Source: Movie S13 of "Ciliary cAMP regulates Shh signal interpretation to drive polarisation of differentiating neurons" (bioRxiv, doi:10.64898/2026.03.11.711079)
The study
The authors film newborn neurons in living slices of embryonic chick spinal cord, and test how signalling at the primary cilium relates to Shh signalling and to neuron shape.

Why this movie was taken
It is the drug-treated half of a pair (control: DMSO). A differentiating neuron is imaged in medium containing 20 µM SAG, a Smoothened agonist. GBS-NLS-KikGR is a nuclear-targeted reporter of Gli-driven transcription. Its protein starts green and is converted to red by light, so green appearing after conversion reports newly made reporter. mKate2-GPI (magenta) marks cell membranes; the label also colours the R of KikGR magenta, so converted reporter may add to the magenta. Left panel: magenta, with green visible before conversion; right panel: apparently green alone. The movie opens with a pre-photoconversion view, followed by post-photoconversion frames with a clock, apparently hours:minutes, reading 17:50 at the end. The stated interval for non-actin imaging is 10 min. No scale bar is visible in the frames seen.

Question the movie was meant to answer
After photoconversion, does green reporter signal change in the SAG-treated neuron, when, and what does the cell's shape do?

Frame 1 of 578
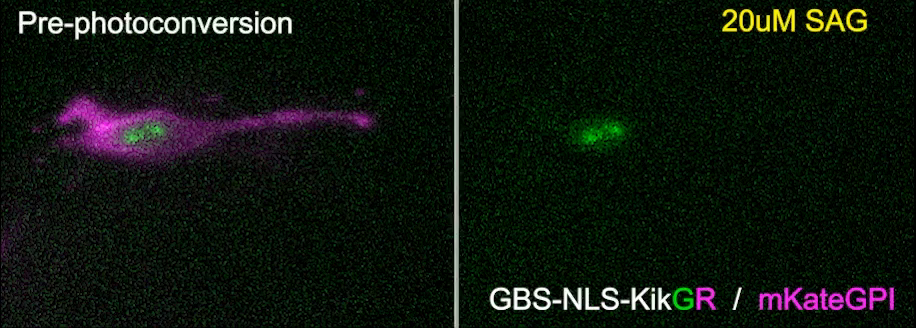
This cell is a newborn spinal cord neuron, probably still stretched between the ventricular surface and the outer edge of the neural tube. mKate2-GPI outlines a spindle-shaped soma with a long, thin process ending in a small swelling on one side and a short, irregular protrusion on the other. The long one is probably the apical process, which newborn neurons later withdraw, but nothing in the frame marks the ventricle.

In vertebrate cells, Shh binding to Patched relieves its inhibition of Smoothened, which accumulates in the primary cilium and shifts Gli proteins toward activators. SAG binds Smoothened directly, bypassing ligand and Patched, but output still depends on the cilium and Gli machinery downstream.

The neuron has already had Gli-driven transcription: unconverted KikGR fills part of the soma, as expected for a nuclear reporter, and is concentrated in two patches. These may be nucleoli, where NLS-tagged proteins often collect. Because fluorescent proteins persist, this pool records past activity, perhaps inherited from the progenitor, and cannot show whether the pathway is active now. Photoconversion will remove most of that history, so any later rise in unconverted KikGR should report newly made and matured protein, lagging transcription. The test is whether that occurs under SAG, and how it relates to changes in the processes.

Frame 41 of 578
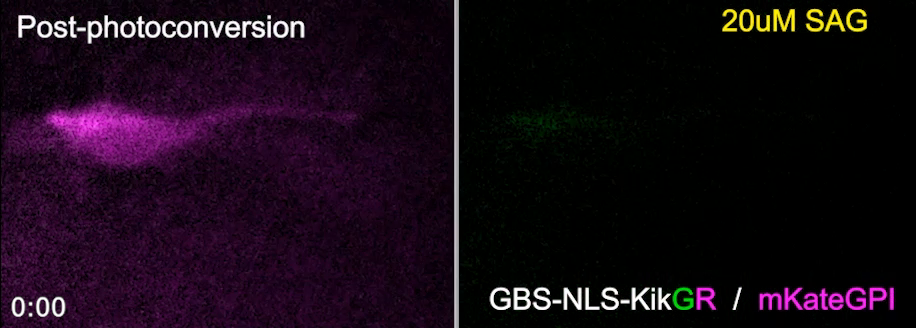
Photoconversion has wiped the neuron's visible store of unconverted reporter, setting a low baseline for judging new Gli-driven synthesis. Violet light irreversibly cleaves the KikGR backbone beside its chromophore, so this loss is optical and says nothing about Shh signalling shutting off. The two nuclear patches are gone, and the once darker soma interior is now filled with magenta, as expected if converted KikGR adds to mKate2-GPI. The faint haze left in the green channel lies toward the short protrusion, where magenta is brightest, so it may be bleed-through or residue rather than new protein. Display scaling also changed, so brightness is not directly comparable across the conversion.

Before conversion, the soma had become rounder and the two patches had swung from lengthwise to crosswise, suggesting the nucleus turned or changed shape. The short protrusion remodelled, ending as a compact point, while the long, probably apical process remains extended, so no clear withdrawal has begun at 0:00.

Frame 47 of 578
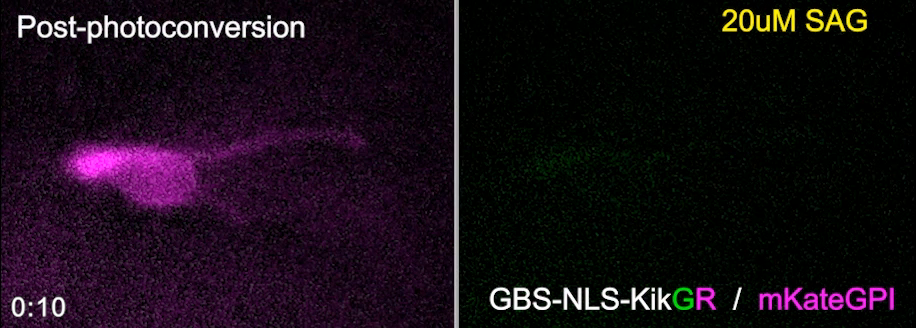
The neuron shows no new Gli reporter yet: unconverted KikGR stays near background, as a faint haze along the soma. Ten minutes is short for newly translated KikGR to mature and accumulate, so this extends the baseline and does not argue against signalling. The SAG label is already present before conversion, so drug exposure probably did not begin at 0:00.

Its shape, however, looks different. The short protrusion, pointed at 0:00, is now a blunt, intensely labelled lobe, and the soma beside it is rounder, meeting the thin long process abruptly instead of tapering into it. The protrusion has probably retracted, gathering mKate2-GPI membrane into a smaller volume, while the evenly filled round part is probably the nucleus, carrying converted KikGR. The whole cell has also shifted and the background changed, so drift, refocusing or new acquisition settings could account for part of this, including the brighter lobe. The long process still reaches about as far, so its withdrawal has not clearly begun.

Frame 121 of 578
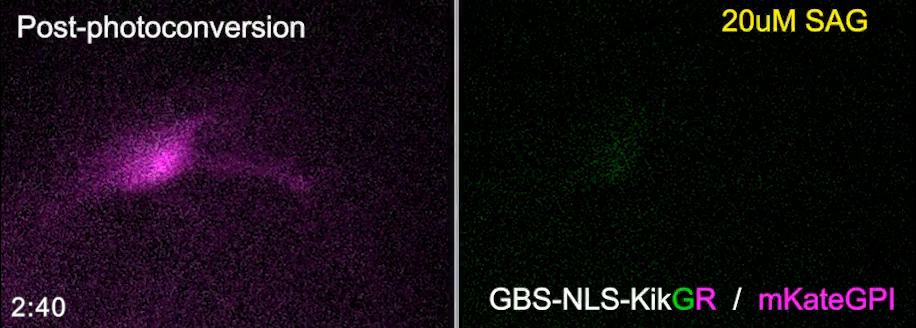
The neuron is remodelling its soma and has begun, at most modestly, to shorten its long, probably apical process, while Gli-driven synthesis remains unproven. The process tip lies nearer the soma by 1:00 and again at 2:40, but tissue drift or tilt out of focus could mimic this, and the process also looks fainter.

The blunt lobe of 0:10 was not a lasting retraction, because that end tapered again by 0:30. The strongest label then moved along the soma, reaching the base of the long process by 1:50. Membrane or Golgi carrying mKate2-GPI may have relocated as the nucleus turned, although converted KikGR may contribute. From 1:30 a broad lobe rises beside that base; it sharpens into a diagonal process that is longest and faintest-tipped at 2:30 and shorter again at 2:40. It is probably a transient new protrusion, though label from a neighbouring cell could add to it. The opposite protrusion fades by 2:40 and the soma becomes more compact.

The unconverted-reporter haze is slightly more concentrated, but it follows the brightest magenta region, so bleed-through competes with early reporter synthesis under SAG.

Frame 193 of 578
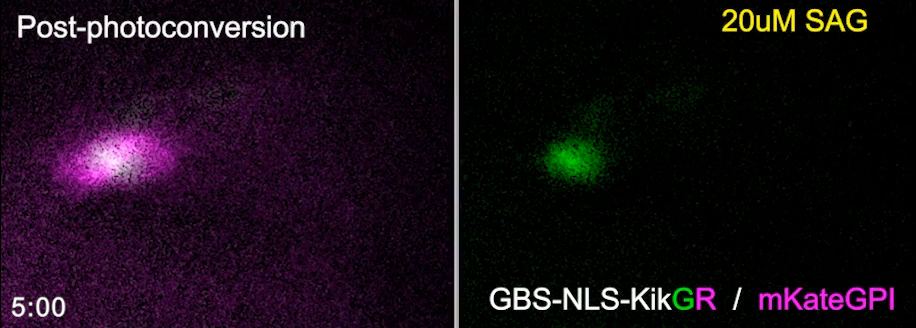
The neuron is now making new Gli reporter while it draws in its long process. Unconverted KikGR steps up at 2:50, hovers until 3:20, climbs from 3:30 and is strong by 4:10; by 5:00 it is nearly tenfold above the 1:10–2:30 level. At 4:40 it forms two patches, recalling the pre-conversion nuclear pattern, so it is probably accumulating in the nucleus. The intensely magenta end has little of it, so bleed-through cannot explain this rise. SAG-activated Smoothened driving Gli activators is a likely cause: the DMSO-treated counterpart shows no return over the same 5 hours, and untreated chick neurons lose Gli reporter at apical abscission and do not regain it during retraction [PMC7252506]. Reporter mRNA made before conversion could still contribute, and this is one cell per condition.

The long, probably apical process halves by 2:50, is a stub at 3:00–3:10 and is gone by 3:20. Its swollen tip nears the soma step by step, which favours true withdrawal over loss of focus. Because protein appearance lags transcription, this coincidence does not show that retraction triggers signalling. Transient tapers extend from both ends around 3:50–4:10, then the soma becomes compact by 5:00. Faint reporter beyond the soma, without matching membrane label, may belong to neighbouring cells.

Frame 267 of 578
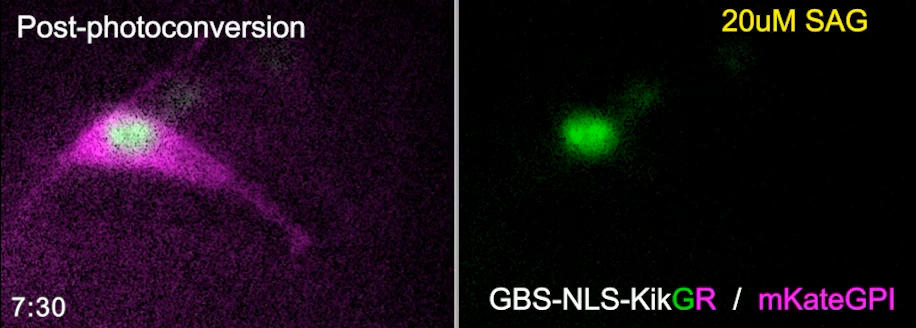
The neuron has moved from a compact soma into active process growth while its nuclear Gli reporter keeps rising. From 5:20 it pushes a thin process from one end, which forks and curves by 6:10, is long by 6:20, ends in a small lobe at 6:40, shortens to a stubby taper at 7:00, then at 7:30 reaches about its 6:20 length again, with a swollen tip. Repeated extension and withdrawal fits growth-cone-like exploration, probably driven by actin and microtubules, perhaps an early axon. The opposite end tapers into a fine strand, and another thin strand rises from the soma by 7:20–7:30, though this could belong to a neighbour.

Unconverted KikGR gains about 40% between 5:00 and 7:30 in a sharply bounded nucleus, and the display is near its ceiling, so the true gain may be larger. Synthesis therefore still outpaces loss hours after conversion, which is hard to explain by leftover short-lived mRNA alone. From 5:50 mKate2-GPI surrounds a nucleus with little magenta, so converted KikGR probably adds little now. The separate faint reporter spots probably mark neighbouring nuclei. Growth following reporter onset does not establish that Shh signalling drives it.

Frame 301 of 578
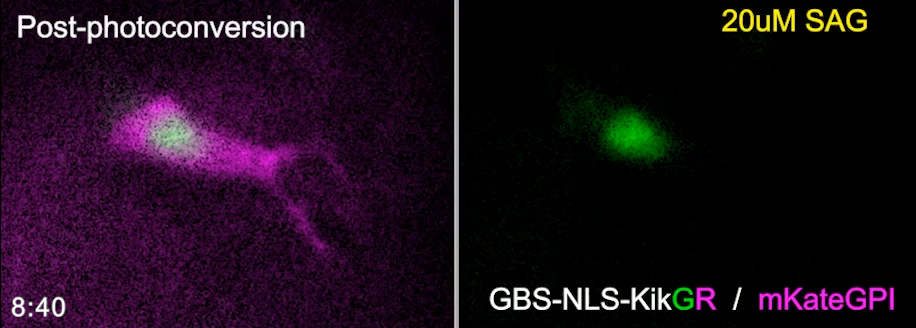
The neuron withdraws its exploratory process, then rebuilds it on the same side as a branched arbor. The long process seen at 7:30 shortens at 7:40 and is only a taper by 7:50–8:00, while mKate2-GPI concentrates at the opposite end. Several fine branches then emerge at 8:10–8:20, and by 8:40 two long branches extend from a thick trunk. Such fast turnover suggests actin-driven filopodia, with microtubules probably stabilising the surviving branches; whether this is an early axon or a migratory leading process is unresolved.

The opposite taper is lost and that end becomes blunt, while soma and nucleus shift toward the branches. A faint neighbouring nucleus ends up on the other side, so uniform slice drift is an insufficient explanation; the soma is probably repolarising or translocating.

Nuclear unconverted KikGR levels off, holding between 7:30 and 8:20 the highest values so far, though the display is clipped there. It drops abruptly and looks blurrier at 8:30–8:40, when the soma membrane label also weakens, so focus is a likelier cause than falling Gli output.

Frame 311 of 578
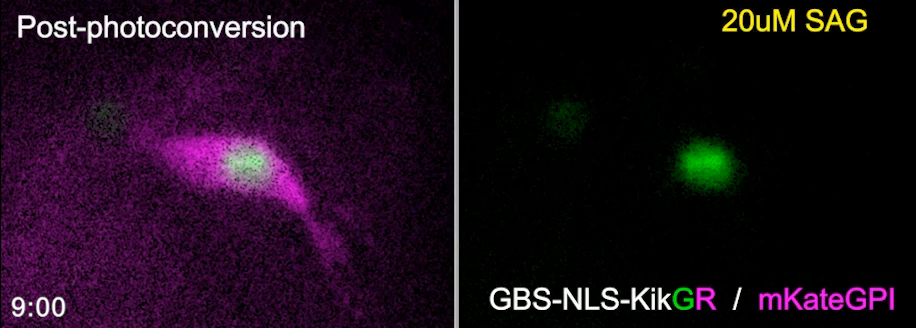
The neuron is translocating its cell body into its process, which favours a migratory leading process over a purely exploratory early axon. Between 8:40 and 9:00 the nucleus advances more than its own diameter into the former trunk, while the faint neighbouring nucleus barely moves and a gap opens between them, so slice drift cannot explain the shift. The process tip stays roughly in place, so the process shortens mainly as the soma moves into it.

One of the two branches is no longer visible by 8:50, and the soma follows the survivor, whose end looks dimmer and frayed at 9:00. In other migrating neurons, microtubules and dynein pull the nucleus forward while actomyosin contracts behind it; something similar probably operates here. The rear changes from blunt to tapered, consistent with being drawn along.

Unconverted KikGR is bright and compact again by 8:50, supporting defocus as the cause of the 8:40 dimming. It shows retained reporter, not necessarily continuing Gli transcription.

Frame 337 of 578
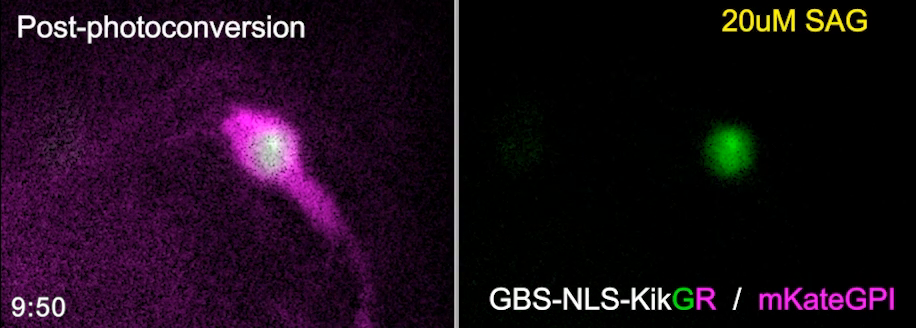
The neuron has nearly stopped carrying its nucleus forward and is extending and reshaping its process, as in the stop-and-go advance of other migrating neurons. The frayed end seen at 9:00 was not collapsing: by 9:10 it has lengthened and carries a side branch, and from 9:20 one continuous process reaches the edge of view. The nucleus shifts less than its own diameter in 50 minutes, so the widening gap to the faint neighbouring nucleus mostly reflects that neighbour moving away.

The base of the process thickens, narrowing sharply to a thin shaft by 9:40. A similar swelling ahead of the nucleus precedes nuclear movement in other neurons, although no such jump follows here yet. Between 9:40 and 9:50 the rear taper draws in to a blunt, mKate2-GPI-rich end and the soma lines up with the process, probably through actomyosin contraction. A faint strand behind may be a remnant.

Unconverted KikGR remains strong in an increasingly round nucleus, so Gli reporter persists through this remodelling.

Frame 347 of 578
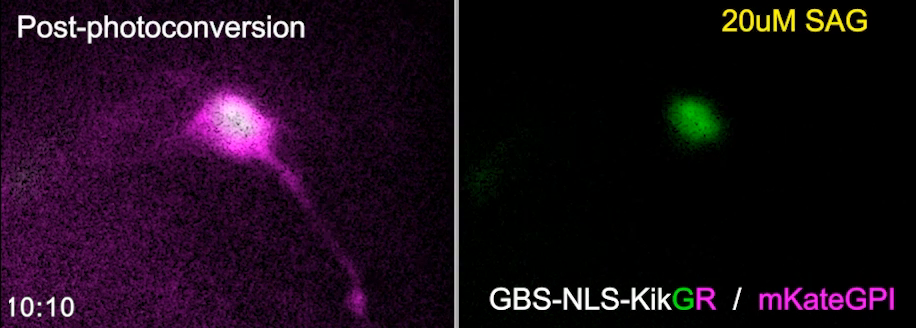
The neuron reverses: its soma backs away from the process instead of advancing into it. The forward nuclear jump suggested by the swollen trunk did not follow, so my preference for a migratory leading process is weakened, and an early axon is again plausible. By 10:00 the thick trunk has become a thin, beaded shaft, and by 10:10 the nucleus lies about one diameter behind its 9:50 position. The process's distal swelling barely moves and the shaft straightens, as if held under tension by an anchored tip; trunk cytoplasm and membrane probably returned to the soma.

At 10:00 the neuron also sends a long process from its rear, along roughly the route of the faint strand seen at 9:50. By 10:10 only a short corner remains, so this bipolar state was brief, although part of the process may have left focus.

Unconverted KikGR remains nuclear but dims by about a tenth, continuing a slow fall from 9:20 while the soma membrane label brightens. Nuclear turning or focus may add to it, but a gradual fall also fits turnover beginning to exceed new synthesis.

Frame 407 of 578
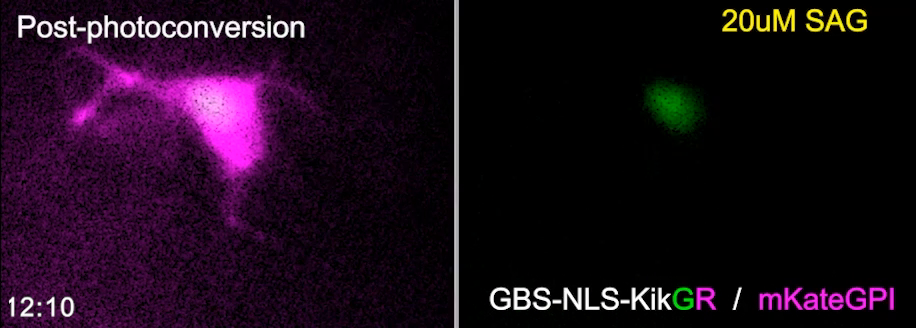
The neuron abandons its single dominant process and becomes multipolar, repeatedly choosing a new growth direction. The long process thins and splits into two fine branches at 10:30–10:50, then is gone by 11:10 except for a bright bead near the soma, so the anchored tip I inferred was at best temporary. By 11:30 several processes spread from the soma. At 11:50 a thicker one with a splayed tip dominates, and by 12:10 the largest is a forked process on a different side. This turnover weakens both readings, committed axon and stable leading process; the cell has probably not yet fixed its polarity, with actin protrusions competing for microtubule support.

mKate2-GPI gathers in the cytoplasm beside the off-centre nucleus, perhaps in Golgi and other secretory membrane.

Nuclear unconverted KikGR falls by about a third over these two hours, continuing its earlier decline. A deeper dip at 11:10 partly recovers by 11:40, so that part is probably focus or nuclear depth. The underlying fall occurs while the membrane label grows more intense, so whole-cell defocus is an unlikely cause. Steady synthesis against steady losses should hold a plateau, so Gli-driven synthesis has probably dropped, unless bleaching or nuclear depth increased.

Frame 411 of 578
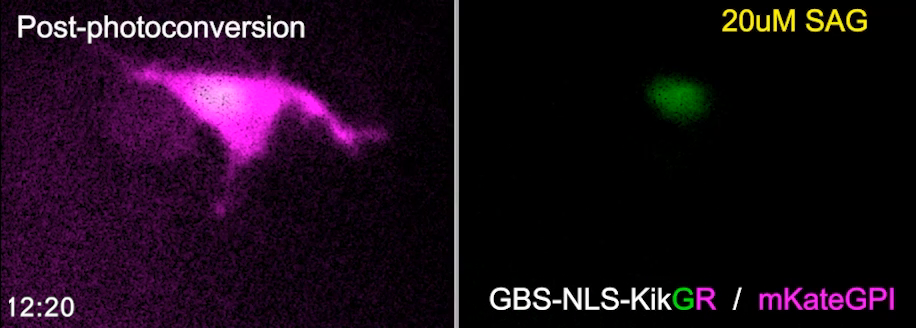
The neuron switches its dominant outgrowth to the opposite side of the soma within one 10-min interval. At 12:10 only a faint, thin strand curved away there. By 12:20 a thick, mKate2-GPI-rich process with a fine tip follows roughly the same route, while the forked process across the soma has lost its visible branches and become a short taper. The new process probably formed as cytoplasm and microtubules filled an existing filopodium-like strand, faster than building a route from nothing, although part of it may have come into focus.

The soma's lower lobe shrinks as the new trunk fills, consistent with membrane and cytoplasm being redistributed, while the thin process below survives with a small bead at its end. This see-saw supports competition among processes in a neuron of unfixed polarity.

The nucleus, marked by unconverted KikGR, turns to lie nearer the line joining the two opposing processes, probably through cytoskeletal tension. Its reporter stays dim but does not fall further, so Gli output remains unresolved.

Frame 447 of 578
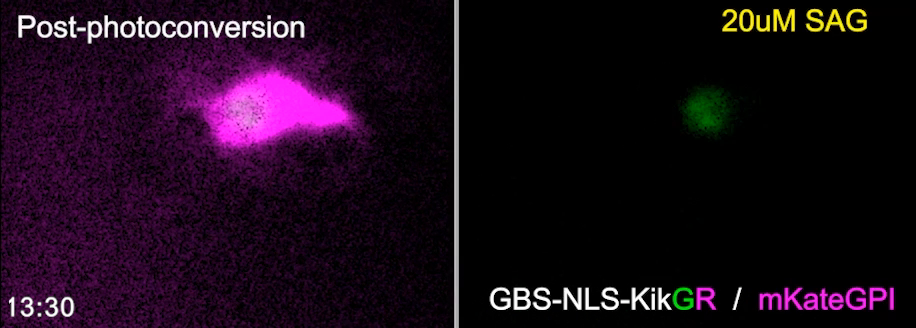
The neuron keeps switching its dominant process and ends with one broad taper instead of several arms. The process favoured at 12:20 straightens and thickens at its base by 12:30, but is only a thin strand by 12:40. The opposite side has thickened by then and spreads into two lobes by 12:50. Both have drawn in to a stubby soma by 13:00, with one thin strand left on the 12:20 side. At 13:10–13:20 thin processes are out again on several sides, and by 13:30 most are gone, leaving the taper on the side favoured at 12:20. That reuse is probably a lingering bias, perhaps from retained microtubules, not yet fixed polarity.

The nucleus moves about one diameter that way between 13:00 and 13:30 and sits at the rear, with mKate2-GPI-rich cytoplasm ahead. Translocation is possible, though slice drift may contribute.

Nuclear unconverted KikGR holds roughly steady until 13:00, then falls by about a quarter by 13:30. It persists at about a third of its earlier peak, compatible with slow decay after reduced synthesis, though bleaching or nuclear depth remain alternatives.

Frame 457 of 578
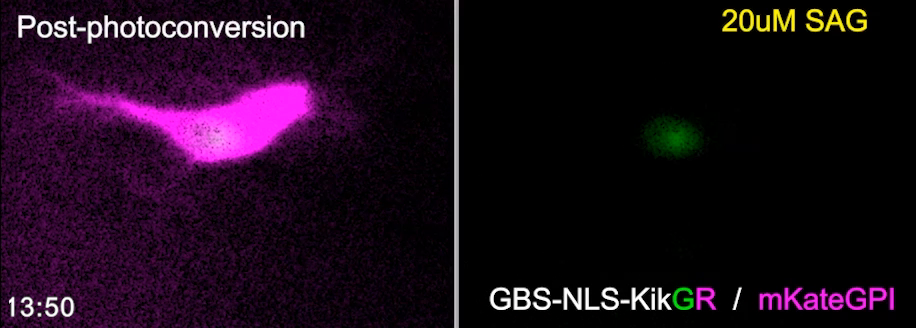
The neuron flips its outgrowth axis again, growing from the nuclear end that was its rear at 13:30. By 13:40 the broad taper has rounded into a blunt, mKate2-GPI-rich end, while a thin strand extends from the opposite side. By 13:50 that strand is longer, thick at its base and finely branched at its tip. This repeats the thin-then-filled sequence of 12:10–12:20, suggesting that microtubules and cytoplasm invade a filopodium-like precursor. A faint haze there at 13:30 means the strand may partly have come into focus.

The nucleus shifts nearly one diameter, partly toward the new process, and becomes oval, probably through cytoskeletal pulling. Some whole-cell drift may contribute. This undoes much of its 13:00–13:30 advance, so the lingering directional bias I proposed did not hold, and sustained translocation is unlikely.

Nuclear unconverted KikGR stays dim but roughly steady, so the polarity switch has no evident immediate counterpart in Gli reporter level.

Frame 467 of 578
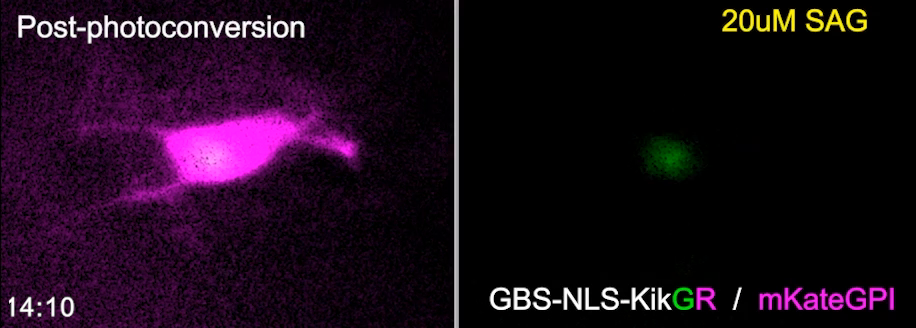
The neuron withdraws the process it had just been filling and puts a new one out of the opposite, formerly blunt end. By 14:00 the process at the nuclear end has shortened into a thick, club-tipped stump, and by 14:10 only a faint thin strand remains there. Filling a filopodium-like precursor, as I inferred at 13:50, therefore did not secure its survival: probably its microtubules withdrew and its membrane and cytoplasm flowed back into the soma, which becomes more compact.

The mKate2-GPI-rich far end sprouts a small knob at 14:00, which gives way by 14:10 to a slender process with a swollen tip and a short side spike. A second strand beside the nucleus strengthens over the same 20 minutes, so the cell is multipolar again, with outgrowth still competing between its two ends.

The nucleus shifts by less than its diameter along with the soma, so translocation is not indicated. Its unconverted KikGR stays dim and nearly steady, giving no sign of renewed Gli-driven accumulation under SAG.

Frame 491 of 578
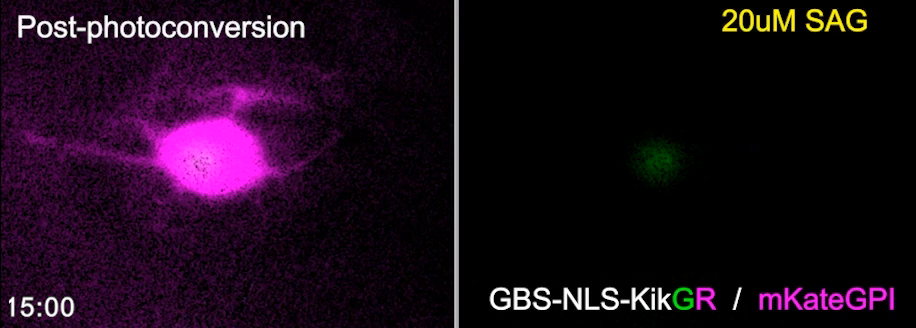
The neuron dismantles its larger processes and rounds up, then regrows thin ones in several directions, so neither end wins the competition. At the nuclear end, the upper strand lengthens at 14:20, the lower one extends by 14:30, and by 14:40 the upper reaches the edge of view while the lower has shrunk to a stub. The opposite process thins to a short spike as that end of the soma becomes blunt. By 14:50 the cell is angular, with only faint traces of processes. At 15:00 the soma is compact, with fine strands at both ends and a new T-shaped branch from its side. Cortical actomyosin contraction probably draws the cell in while actin rebuilds protrusions, although focus may exaggerate the abrupt loss at 14:50.

Nuclear unconverted KikGR declines gradually, most clearly from 14:40, ending the near-steady phase. With membrane label still intense, this fits turnover outpacing Gli-driven synthesis despite SAG, but bleaching or nuclear depth could also contribute.

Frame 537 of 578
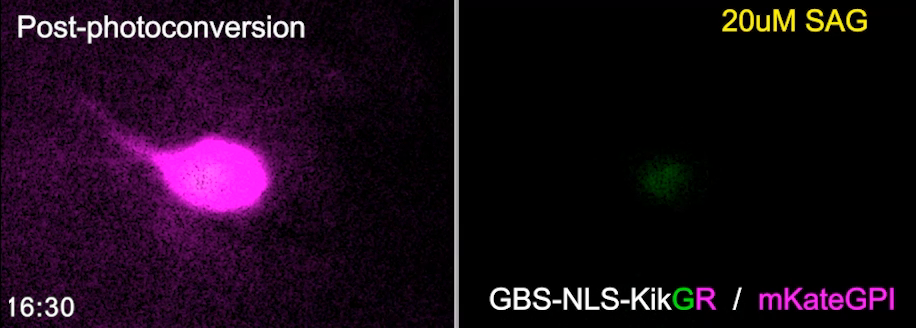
The neuron resolves from multipolar to unipolar, but only by repeatedly losing and rebuilding one process at the nuclear end. At 15:10 the side branch and the strand at that end are still extended; by 15:20 that strand has thickened into the dominant process while the others fade. By 15:30 only a faint stub remains beside an angular soma with a blunt opposite lobe, which is then drawn in. A thin strand at a new angle appears at 15:40 and is gone at 15:50. By 16:00 a long, curved process is out from the same end; at 16:20 it has a broad trunk and forks into two long fine branches, and by 16:30 it is a shorter taper. Microtubules and cytoplasm probably fill each attempt while actomyosin rounds the opposite end. Outgrowth stays at one end, though not continuously, so polarity may not be fixed. The nucleus barely moves within the soma, giving no sign of translocation.

Nuclear unconverted KikGR is faint but has stopped falling measurably, so residual Gli-driven synthesis may now roughly balance loss, or the remaining reporter may be very stable. Nothing here shows renewed accumulation under SAG.

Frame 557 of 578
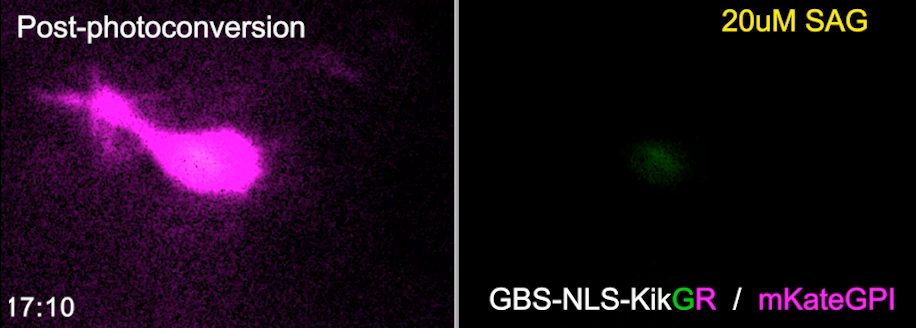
The neuron loses its single process within 10 minutes, then rebuilds a much stouter one from the same end, so the unipolar shape at 16:30 was not stable but the choice of side persisted. By 16:40 the soma is a smooth oval, displaced slightly away from the lost process, and only a faint tuft lies at that end at 16:50. A splayed process appears at 17:00. By 17:10 it has a thick neck, an mKate2-GPI-rich swelling and several fine tips, resembling a growth cone. Actin protrusions probably reopened the route before microtubules, membrane and cytoplasm filled it, although refocusing could exaggerate the speed of loss and return.

The soma and nucleus shift back toward the new process by less than a nuclear diameter, as expected if it pulls on them, but too little to show translocation.

Nuclear unconverted KikGR stays faint and nearly steady, so this vigorous regrowth occurs without visible renewed Gli-reporter accumulation under SAG.

